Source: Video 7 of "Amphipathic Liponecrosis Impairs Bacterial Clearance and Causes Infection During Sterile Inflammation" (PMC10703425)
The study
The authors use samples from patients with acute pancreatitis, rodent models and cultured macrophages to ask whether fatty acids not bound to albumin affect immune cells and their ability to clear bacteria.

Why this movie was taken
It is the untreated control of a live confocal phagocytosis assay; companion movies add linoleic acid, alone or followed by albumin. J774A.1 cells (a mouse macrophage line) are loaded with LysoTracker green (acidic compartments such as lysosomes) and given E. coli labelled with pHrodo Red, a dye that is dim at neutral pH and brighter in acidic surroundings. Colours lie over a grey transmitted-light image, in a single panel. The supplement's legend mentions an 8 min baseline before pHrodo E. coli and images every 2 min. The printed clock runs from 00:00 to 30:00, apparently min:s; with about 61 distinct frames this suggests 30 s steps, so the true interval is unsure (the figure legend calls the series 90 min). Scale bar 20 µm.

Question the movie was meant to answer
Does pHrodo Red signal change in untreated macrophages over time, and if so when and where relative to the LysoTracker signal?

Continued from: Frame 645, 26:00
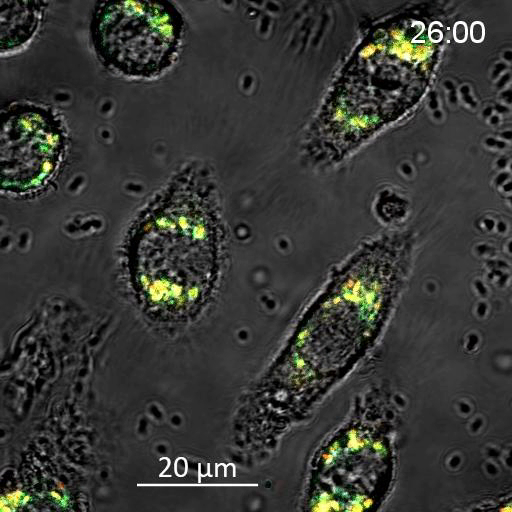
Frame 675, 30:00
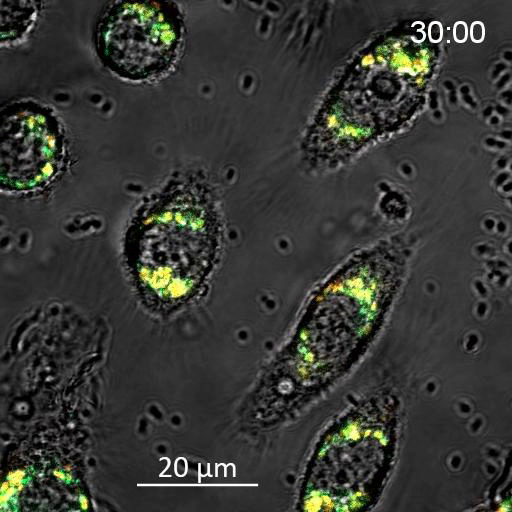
The macrophages end the series, about 90 min in, with acidified cargo held in lysosome-rich groups beside the nucleus. In the central cell, the lower patch draws together into two large co-labelled bodies by 30:00, one with a ring-like outline, as phagolysosomes fusing or packing tightly would do. The large left cell's base rises further into view, its co-labelled groups now arching around the nucleus; this supports delayed success and my reading that they appeared by movement. A refractile vacuole without either dye, probably a macropinosome, appears in its ruffled sheet. Sorting is incomplete: the middle right-hand cell keeps a mostly pHrodo strip along its upper flank, and the central cell keeps its rod-shaped pHrodo spot.

The middle cell's lower lobe rounds up by 28:00, then flattens into a tapered tail, while its round refractile body stays near the lower lysosomes without either dye.

In the five untreated macrophages that stayed mostly in view, a little over half of the final pHrodo signal had appeared by 30 min and about three quarters by 60 min; the rest came slowly and unevenly, most of it in the central, middle and upper right cells. Free E. coli stayed dim throughout. This supports uptake and acidification, but does not show bacterial killing.

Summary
J774A.1 macrophages catch E. coli with actin ruffles, enclose them in phagosomes that V-ATPase is known to acidify, and appear to pass the cargo to lysosomes. The clock rolls over after 58:00, so the series is 46 images over 90 min. During the 8 min baseline the cells ruffled, LysoTracker brightened in fine puncta and no pHrodo showed. Bacteria crowded in by 12–16 min with only faint pHrodo, partly its neutral-pH glow. From 14–24 min pHrodo strengthened in most cells, first beside and then over LysoTracker. From about 30 min, co-labelled cargo gathered beside the nucleus in groups that formed, loosened and regathered. In five cells that stay mostly in view, pHrodo reached about 55% of its final level by 30 min, held near 55–65% until about 52 min, then built slowly and unevenly. The steep whole-field rise after 84 min comes largely from the large left and lowest cells moving back into view. The cells crawl as they feed: the central cell's nucleus advanced about 15 µm between 24 and 54 min, behind a ruffling front, while bacteria on the substrate stayed put. Most visible edges were smoother at 90 min.

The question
Yes: untreated macrophages gain pHrodo inside their outlines. It is absent through 8 min, faint at 10–14, clear by 16–24 and strong at 74 and 90 min. At 20 min only about an eighth to a quarter of pHrodo-positive area carries LysoTracker; by 48 min it is roughly 70–85% and by 60 min 80–90%, around the nucleus, with a few mostly pHrodo spots remaining. Free bacteria show almost no signal, which argues against a general dye change. In the albumin companion movie very bright pHrodo spots carry little LysoTracker, so dye bleed-through is unlikely to create the overlap, though its display settings may differ. The movie answers direction, place and approximate timing clearly. It answers rate and mechanism only partly: there is one field, cells leave and enter, focus shifts, and fusion is not resolved. It does not show killing, and says nothing alone about fatty acids.

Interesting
1. Macrophages appear to clear bacteria locally. In the gap between the central and middle right-hand cells, countable free E. coli fall from 8 at 24 min to 1 by 48, while a band farther away falls only from 20 to 15. In the fatty-acid companion movie, whose cells gain almost no pHrodo, free bacteria do not decline. Uptake probably contributes (moderate confidence); sweeping by ruffles and crawling cells could too. Test: count bacteria with and without cytochalasin D and in cell-free fields.

2. LysoTracker stays nearly flat from 6 to 18 min in the five cells, then rises about threefold, alongside pHrodo. The new acidic signal may be the phagosomes themselves, gathered lysosomes or newly made ones; continued dye loading and focus could contribute (low confidence in cause). Test: image LAMP1 and TFEB reporters, with a no-bacteria control and nocodazole.

3. Macrophages differ in pace. At 24 min the large left cell has LysoTracker but about one-seventh as much pHrodo; at 90 min the two are similar in a cell at that place. A thin process stays in view between, which supports identity without proving it (low to moderate confidence). This could mean delayed uptake rather than failure. Test: track cells in volumes, with a pH-insensitive bacterial label to separate uptake from acidification.

